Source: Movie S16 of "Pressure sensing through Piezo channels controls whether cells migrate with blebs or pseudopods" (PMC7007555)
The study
The authors film Dictyostelium amoebae, mostly under agarose, to ask how mechanical load affects the projections they move with, and compare the Ax2 parent with mutants lacking the stretch-operated channel Piezo. Blebs are rounded, expand abruptly and at first lack F-actin at their membrane, leaving an F-actin scar behind; pseudopods expand more slowly and always have F-actin at their leading edge.

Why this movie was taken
It is a test with a chemical stimulus, the chemoattractant cyclic AMP, detected by the receptor cAR1, instead of load. Parent and Piezo-null cells appear to be mixed in one field, one strain red and the other green, probably with F-actin reporters. Which colour is which strain, the dose, the moment of addition and the frame interval are not given. Single panel, 100 frames; scale bar 20 µm (first frame).

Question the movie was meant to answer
What do the shape, edge and projections of red and green cells do over the movie, and do the two colours differ?

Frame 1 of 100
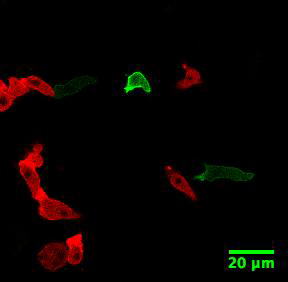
Dictyostelium amoebae crawl by pushing out a front while myosin II contracts the rear. The front can be a pseudopod driven by actin polymerisation, or a bleb, where internal pressure lifts membrane off the cortex. Starved cells follow cyclic AMP through the receptor cAR1. From other work, a sudden uniform rise in cyclic AMP triggers a transient burst of actin polymerisation at the cell edge within seconds (PMC3795335), then rounding up ("cringe") and new projections, often including blebs. The experiment asks whether this chemical route to blebbing still works without Piezo, the channel that senses load.

At the start the cells look polarised and developed enough to respond. Most are elongated, about 15–27 µm long, and several of the majority strain touch end to end in short chains, as aggregating cells do. The three minority-strain cells show a thin cortical rim, consistent with an F-actin reporter. One is arched, and another has a spiky, reporter-rich end, which could be a growing front or a retracting rear. The majority strain has more reporter in its cytoplasm, so its cortex is harder to read; differences in brightness probably reflect expression. One majority cell is already broad and round, and some have small rounded knobs, but a single frame cannot show whether these are blebs. The isolated majority cell is blurred and probably only partly in the optical section. Nothing here shows whether cyclic AMP has been added.

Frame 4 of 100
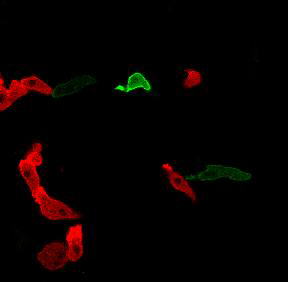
The cells are still crawling individually, with no shared response that would mark a cyclic AMP rise. The arched minority-strain cell pushes a new projection about 4 µm out from one corner. It is reporter-rich when it becomes clear, so actin polymerisation probably drives it as a pseudopod; a bleb should first appear as a rounded bulge with a bare membrane.

The elongated minority-strain cell extends its spiky end about 3–4 µm toward its neighbour while its opposite, smooth end draws in by 1–2 µm, so the spiky end is more likely its front.

Majority-strain cells do both things too. One advances a reporter-rich end by about 4 µm beside the round cell, and another enlarges its terminal knob. The isolated one shows less and less of itself, losing its arms and about a quarter of its visible area. It is blurred, so it may be tilting out of the optical section rather than contracting. Its neighbours do not round up with it, so this is not a cringe. No clear strain difference shows yet.

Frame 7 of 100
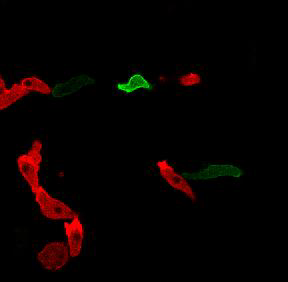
The cells are still migrating without a shared response, and one majority-strain cell has caught up with the chain ahead. Beside the round cell, its reporter-rich, jagged front advances about 3 µm and meets the tapered tail of the next cell, while its own rear follows by about 2 µm. This fits head-to-tail streaming; in other work, aggregating cells follow cyclic AMP released by those in front.

The lower minority-strain cell now withdraws its smooth end by about 4 µm, fastest at the close of the interval, as its other end thickens and edges forward. This supports the smooth end as the rear, probably pulled in by myosin II. The arched cell's new projection broadens while its body shrinks, so cytoplasm is probably flowing into it.

The knob I noted on the neighbouring majority cell advances as a bright, angular front, more like a pseudopod than a bleb. The round cell barely changes, and both strains still make reporter-rich fronts.

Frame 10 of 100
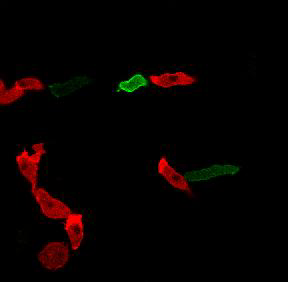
The amoebae keep migrating without a shared response. Beside the bright minority-strain cell, the isolated majority cell reappears as two separate patches that join, its visible length doubling to about 22 µm between two frames before its nucleus becomes visible. That is far too fast for growth, so the cell is probably settling back into the optical section.

The leading majority cell near the lower minority-strain cell pushes a thin spike from its ragged front. The front then fills in as a smooth, reporter-rich cap while the tail draws in. That suggests actin-driven advance; the cap is rounded, but it shows no bare membrane or scar that would mark a bleb.

The bright minority-strain cell loses its arch and pulls in both ends, leaving a small reporter-rich remnant at one. Contraction is plausible, but no neighbour joins in, so this is not a synchronous cringe. Below, the chain's last elongated cell draws its rear forward by roughly 3 µm, while the round cell stays put. No strain difference is clear.

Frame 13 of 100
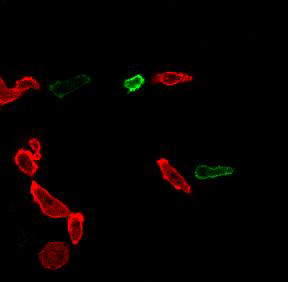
The cells now give their first shared response, and it looks like the onset of the cyclic AMP reaction. At the end of the interval, the cytoplasm dims and the cortex sharpens in nearly every cell of both strains. If the reporter binds F-actin, it is probably leaving the cytoplasm for newly polymerised filaments. Reporter-rich front caps give way to a more even rim, as expected when cAR1 is stimulated all around the cell. A focus shift could also sharpen the rims, so the next frames matter.

Contraction accompanies this. The lower minority-strain cell shortens by about a quarter, pulling in both ends and leaving its neighbour, and the bright one becomes more compact. The leading cell of the lower majority chain smooths its ragged front, and its tail thins and parts from the follower. The two small, rounded lobes beside it are fully rimmed, so they are not clearly fresh blebs. The round cell barely responds. The shared timing gives no sign that Piezo is needed for this step.

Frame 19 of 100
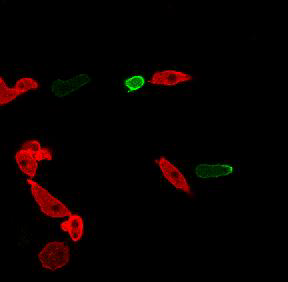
The first actin response is ending and the cells are starting to make new projections. Through the first half of the interval the cortex stays sharp. The rim then fades and the cytoplasm refills with reporter in both strains, so nuclei stand out as dark holes. In majority cells the rim is back near its earlier level about six frames after it sharpened. Cell outlines hardly move meanwhile, which favours reporter shuttling between filaments and cytoplasm over a focus shift, and supports a brief, cAR1-driven burst of polymerisation.

As filaments disassemble, outlines smooth: the bright minority cell becomes a compact oval, and the lower one loses its waist, a mild cringe at most.

Right at the end, the last elongated cell of the majority chain throws out a side lobe of roughly 4 µm within one frame, and another spreads beside the two small lobes. Their abruptness suits blebs, but both are reporter-rich and show no clear bare membrane. The best bleb candidate is in the chain cut by the field edge, where a hazy lobe appears beyond a reporter-rich line at one cell's old tip. The lower minority cell instead builds a reporter-rich cap at its former rear, probably new actin assembly there. One such difference is too little to assign to strain.

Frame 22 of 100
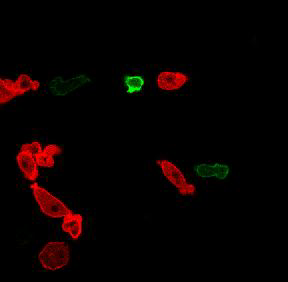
The cells have moved from the actin burst into the second phase of the cyclic AMP response, in which contraction and blebs appear together. The isolated majority cell shows the contraction best: it draws in both tapered ends, shortens by about a quarter and widens, with most of the rounding done within two frames. This is a clearer cringe than before, probably powered by myosin II.

Blebs now carry their actin signature in both strains. A majority cell in the chain cut by the field edge rounds its tip into a knob, then bulges along its flank within one frame; its old outline stays as a reporter-rich line under the dimmer bulge, probably the F-actin scar. The faint minority cell does the same at its broad end: a corner bulges by about 2 µm, with a line inside close to the former edge, and a second lobe then rises beside it. Together these give the cell its notched outline. Pressure lifting membrane off the cortex fits both cells.

Other lobes are less clear. The spindle beside the lower minority cell inflates a lobed, reporter-filled knob from a tip that was partly out of focus, and the upper cluster adds another. The lower minority cell swaps its reporter-rich cap for a broad lobe behind a waist within one frame, also bleb-like, and the bright one grows reporter-rich corners. The round cell stays inert. Both strains reshape on similar timing.

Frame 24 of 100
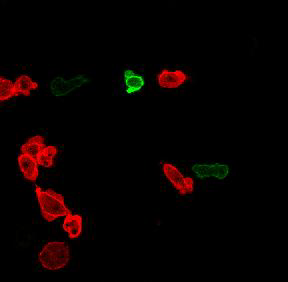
The cells are blebbing, and the largest blebs so far now show the actin signature. The large majority-strain cell in the lower chain bulges along one flank, then along the opposite flank a frame later. Each bulge appears within one frame. Inside, a reporter-rich line still follows the old cell outline, clearest beneath the second bulge, whose outer edge is weaker. That line is probably the abandoned F-actin cortex, or scar, left when pressure pushed the membrane away. A new lobe on the upper cluster has a similar line at its base.

The bright minority-strain cell also throws out a rounded lobe from one corner within a frame, roughly 3 µm across. The lobe is dimmer than the cortex and has no rim of its own, while the body keeps a sharp rim across the base, as a fresh bleb should. The isolated majority cell grows small shoulders as its body narrows. The lower minority cell fills its waist and edges forward at one end, less abruptly.

Both strains bleb after the actin burst, so if one is Piezo-null, Piezo seems dispensable for the chemical route.

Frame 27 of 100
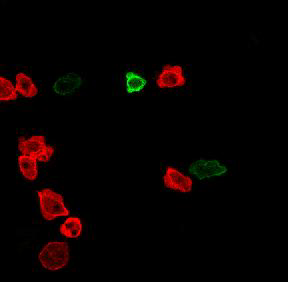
The cells are in full blebbing phase, and the older blebs are now being repaired. In the large majority-strain cell of the lower chain, the reporter-rich lines inside both flank bulges fade frame by frame while the outer edges firm up. The bulges stay out, so the old F-actin scar is probably disassembling as a new cortex forms under the bleb membrane.

New lobes keep appearing. The isolated majority cell pushes several from one side, with a reporter-rich arc at their base, and the upper cluster and the chain's last cell add others.

The minority strain does the same. The lower cell bulges by about 2 µm along its flank within a frame; its former rim stays as a brighter line inside, then fades over the next two frames as the outer edge strengthens. The faint cell shortens by about a quarter, probably by contraction, and within two frames a dim bulge fills its notch. A reporter-rich line stays exactly where the notch's edge had been, so this is a bleb with its scar. In other work, Dictyostelium blebs form preferentially at concave edges (PMC5532237), which suits this site. The spindle also shortens and broadens.

Both strains therefore bleb; the round cell remains largely inert.

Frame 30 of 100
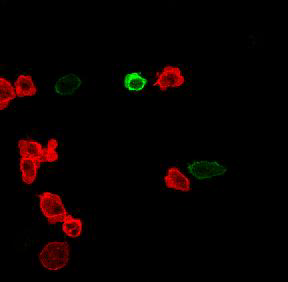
The cells are still blebbing, and this interval gives the clearest view of the bleb cycle so far. In the upper cluster, the lower majority cell inflates its free end within one frame. The new lobe starts with a hazy edge; one frame later the edge has sharpened, while a reporter-rich line still crosses its base. Pressure probably tore the membrane off the cortex, and new F-actin is assembling beneath it before the scar is gone.

The large cell in the lower chain does the same at a fresh site. As its older bulge merges into the body, a lobe erupts toward the next cell, with a bright line at its base. Another majority cell, cut by the field edge, bulges too.

In the bright minority cell, a crescent-shaped lobe swells around a sharp inner rim, strengthening its bleb reading. The faint minority cell completes the cycle: the line inside its large bulge is strongest one frame into the interval, then fades until the cell is a smooth oval. The lower minority cell loses its internal lines and smooths, as expected if its scar is disassembling. Both strains therefore bleb, but three minority cells are too few to compare frequency.

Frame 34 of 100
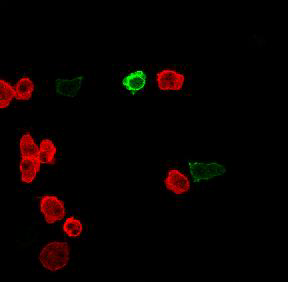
The cells are still blebbing, but some are beginning to return to actin-rich projections. In the upper cluster, the upper majority cell inflates a dim lobe at its free end within one frame, with a reporter-rich line across the base. The lobe gains a rim a frame later, and the line then fades as the lobe merges with the body. So the cortex is probably rebuilt within two or three frames, while the old F-actin scar disassembles. The two-lobed cell beside it swells between frames 32 and 33, absorbing most of its notch.

Elsewhere, the isolated majority cell pulls in its spiky tail and becomes compact, and the large lower-chain cell loses its scar and draws away from its neighbour.

In the minority strain, the bright cell adds two rounded lobes outside its sharp inner ring, probably new blebs. The other two become angular instead: the faint cell draws one corner into a reporter-rich point, and the lower one builds spiky corners beside its neighbour, probably through renewed actin polymerisation. With three cells, that cannot be called a strain difference.

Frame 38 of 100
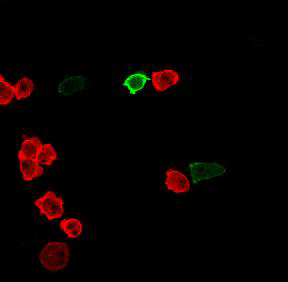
The majority cells are still blebbing, while several cells return to angular, actin-rich edges, so the response is ending unevenly. In the upper cluster, the upper cell bulges along its flank within one frame, and its former outline persists as a reporter-rich line inside, probably the F-actin scar. The bulge has a clearer rim a frame later, and a lobe on the cell below appears at the same time. The lower chain's small cell then throws out a lobe in the last frame.

The large cell beside it turns star-shaped over several frames as reporter-filled corners emerge. Renewed actin polymerisation is likely, though small blebs could contribute. The isolated cell loses its lobes and shifts about 3 µm toward the bright minority cell, which suggests crawling is resuming.

In the minority strain, the bright cell absorbs its outer lobes and extends a thin spike toward that neighbour. The faint cell loses its point, and the lower one's spiky edge straightens. None shows a convincing new bleb, but three cells cannot establish a difference.

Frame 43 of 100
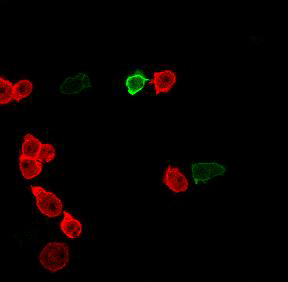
The majority cells are repolarising, with blebs apparently giving way to longer, reporter-rich projections. The large lower-chain cell loses its star-like corners and bulges at the end facing the upper cluster. Its old outline persists as a line across the base, probably an F-actin scar. The bulge then fills with reporter and tapers to a point as the body smooths and the cell lengthens by about a third. Probably a bleb opened the site and actin polymerisation took it over. The small cell behind it sharpens a lobe in the same direction, perhaps toward a shared cue, although its body barely moves. Blebbing continues: the upper cluster's top cell pops out a rounded knob within one frame, while the cell below absorbs its side lobe.

In the minority strain, the faint cell extends a thin point and then an irregular, lobed end, and the bright cell keeps its spike as its neighbour grows a point toward it. The lower cell changes little apart from a corner spike. Both strains are regaining projections, without a clear difference between them.

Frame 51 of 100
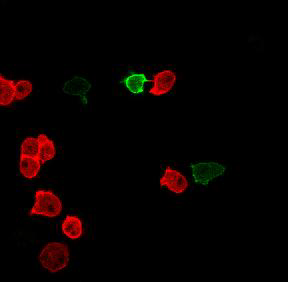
The cells are regaining actin-rich fronts, but these are not yet stable and polarity keeps being redirected. The large lower-chain cell shortens its single pointed projection, and a rounded lobe bulges beside it within one frame. The lobe is dim at first, with the reporter-rich old edge still crossing its base, probably an F-actin scar. Over the next few frames it fills and sharpens into a reporter-rich corner, leaving a concave edge between two competing fronts. As before, a bleb opened the site and actin polymerisation then took it over. The small cell behind withdraws its lobe and rounds up, so the shared direction I suggested did not last.

The upper cluster's small cell pops out a knob of about 3 µm within one frame. Its former edge stays as a line across the base for several frames, marking a bleb; the cell then lengthens as the knob merges with its body, and its neighbours become smoother. The isolated cell and the spindle broaden into angular fronts.

In the minority strain, the bright cell adds spikes opposite the one bridging to its neighbour. The faint cell smooths its lobed end and extends a narrow, reporter-rich projection from its flank, more like actin-driven growth than a bleb. Blebbing now shows mainly in the majority strain, but three minority cells cannot establish a difference.

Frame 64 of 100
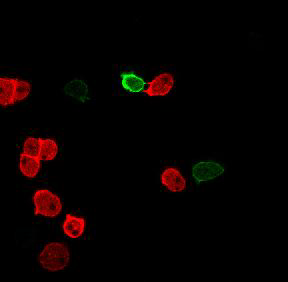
The cells are settling out of the blebbing phase: most outlines smooth, and I see no convincing new bleb. In the majority strain, the upper cluster's small cell absorbs its knob, the spindle withdraws its angular front into a smooth oval, and the large lower-chain cell loses its two competing fronts except for a small corner. Internal pressure has probably fallen or the cortex has regained its hold on the membrane.

Remaining activity looks actin-driven. The small lower-chain cell raises reporter-rich spikes that shift between corners, and the isolated cell forms a ragged edge, then two points toward the bright minority cell.

That minority cell gathers its opposite spikes into a pointed projection over about five frames, then spreads it into a broader cap. Both are reporter-rich throughout, brighter than the body behind them, so this is a pseudopod rather than a bleb, which would start dim. The faint cell withdraws its narrow projection and restarts at that corner; the lower one smooths into a teardrop with one small point. Both strains quieten, but neither has resumed clear migration.

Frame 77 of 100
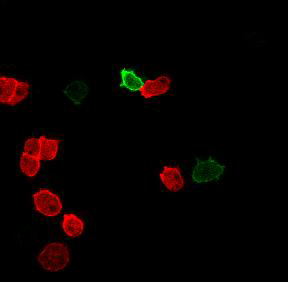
The cells have left the blebbing phase and are restarting actin assembly at scattered sites, mostly without committing to one front. In the minority strain, the lower cell shows this best: its teardrop outline gains reporter-rich spots along the edge, then thin spikes on several sides, resembling filopodia. The faint cell withdraws its projection, becomes nearly round, then raises two small points. The bright cell's broad cap resolves into separate spikes.

Majority cells behave similarly. The spindle exchanges its smooth oval for angular corners, the upper cluster's right-hand cell grows pointed ones, and the small lower-chain cell gathers its spikes into a blunt cap.

The isolated majority cell goes furthest. Its two points merge into a broad, reporter-rich front touching the bright minority cell, while its opposite end draws in slightly, so it is probably repolarising.

I see no convincing new bleb in either strain. Probably the cyclic AMP response has largely adapted, leaving local actin activity to compete, and Piezo appears unnecessary for this recovery. The round cell stays inert.

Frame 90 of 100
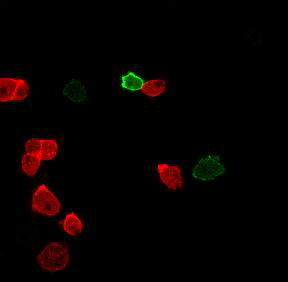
The cells remain in the recovery phase, with actin assembly flaring at one site and fading at another, but some majority cells now concentrate it at a single corner. The large lower-chain cell stays a smooth oval for half the interval, then raises a small bump that grows over several frames into a reporter-rich taper toward the upper cluster. The spindle similarly builds a blunt, reporter-filled knob. Gradual growth without a basal scar suggests pseudopods rather than blebs.

Other fronts fail. The isolated majority cell narrows its broad front to a point against the bright minority cell, so the repolarisation I suggested did not hold. Its outline also shortens by about a fifth, but the whole cell dims and blurs while its neighbours do not, so part of that is probably the cell leaving the optical section. The small lower-chain cell extends a narrow projection toward its neighbour, then withdraws it.

In the minority strain, the bright cell exchanges its spikes for rounded knobs, then largely absorbs them. The lower cell loses its long spikes and keeps a ragged, reporter-spotted edge on one side; the faint cell's points come and go. With three minority cells, slower recovery cannot be attributed to strain.

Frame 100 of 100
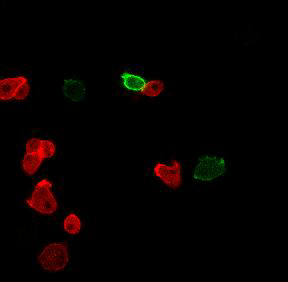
The cells end the movie still in recovery, with actin assembly jumping between competing sites; the single-corner fronts I saw in two majority cells did not hold. The large lower-chain cell's taper sinks into a dome as a reporter-rich knob appears on its flank. At the original site a dim, blurred dome then rises within one frame, leaving a reporter-rich band at the old tip, and over the next three frames it fills into a bright, rounded cap. That is the order of a small bleb taken over by actin, but the blur leaves an out-of-focus pseudopod possible. The spindle adds a second horn, leaving a concave edge between two fronts. The isolated cell pushes a projection that overlaps the bright minority cell's edge, then withdraws it; the small lower-chain cell rounds up.

Minority cells act alike: the bright one smooths, then builds a point at its free end, while the faint one's point extends and shortens and the lower one gathers bright spikes at one end.

Overall, both strains share the actin burst, reshaping and blebbing, so Piezo seems dispensable for the chemical route if one strain lacks it. Too few minority cells rule out comparing blebbing frequency or recovery.

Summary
Starved Dictyostelium cells crawl by actin polymerisation at the front and myosin II contraction at the rear, and cAR1 stimulation reorganises both. Until about frame 10, most cells were elongated and moving independently, some in head-to-tail chains. By frame 13, nearly all sharpened their cortex as their cytoplasm dimmed, consistent with a burst of F-actin assembly. This probably marks cyclic AMP arriving, although its addition is not shown. The burst lasted about six frames and had faded by frame 19. If this movie used the 2 s interval shown on clocks in other movies of the study, that is about 12 s, fitting the transient F-actin peak known after a uniform cyclic AMP dose (PMC3795335). Cells then shortened and rounded unevenly, and from about frames 19–21 to 51 lobes erupted, often within one frame. The best examples left a reporter-rich line along the old outline, probably the F-actin scar, which faded over a few frames as a new cortex formed under the bleb. Pressure from myosin II contraction probably drove them. From frame 38 onward, actin-rich corners and spikes returned, overlapping with the last blebs. By frame 100, cells were still mostly compact, about 11–15 µm long, with competing fronts and no sustained migration.

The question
Partly answered. Both strains showed the cortical actin burst together (frame 13), lost it by about frames 19–22, reshaped (frames 19–30) and regained actin-rich projections. Both also blebbed, starting at about the same time. Majority cells did so clearly (frames 21, 23–24, 29–30, 33, 37, 39, 45 and 48). So did the minority: the faint cell at a corner (frames 21–22) and into its concave side (frames 26–28), and the lower cell along its flank (frames 25–27), each with the old edge persisting as a line that then faded. The bright cell threw out a dim, rimless lobe over an intact cortex (frame 24). Blebbing after frame 38 seemed commoner in the majority strain, but three minority cells against about ten cannot establish a difference. If the strains are parent and Piezo-null, neither the early actin response nor the blebbing that follows needs Piezo. Unknown strain identity prevents assigning any difference.

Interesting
1. Bleb sites may seed actin-driven fronts. In the large lower-chain majority cell, a bulge with a scar at its base filled with reporter and tapered into a long projection (frames 39–43), and a second became a reporter-rich corner (frames 48–51). Freshly exposed membrane might favour actin nucleation. Confidence is moderate, as both cases come from one cell; image Arp2/3 or SCAR at higher frame rate and see whether blocking blebs reduces new fronts.

2. Polarity recovers slowly. Elongated cells became compact, and fronts that seemed to commit collapsed again (frames 77–100). Persistent uniform cyclic AMP could leave sites competing without a direction. The behaviour is clear, the cause uncertain; wash out the cyclic AMP or impose a gradient, using a Ras or PIP3 reporter.

3. The broad, round majority cell barely responded throughout, with no cortical sharpening at frame 13. It could be undeveloped with little cAR1, or unhealthy. The lack of response is clear, but one cell cannot identify the cause. Combine a cAR1 reporter and viability dye with a folate challenge, to which undeveloped cells should respond.

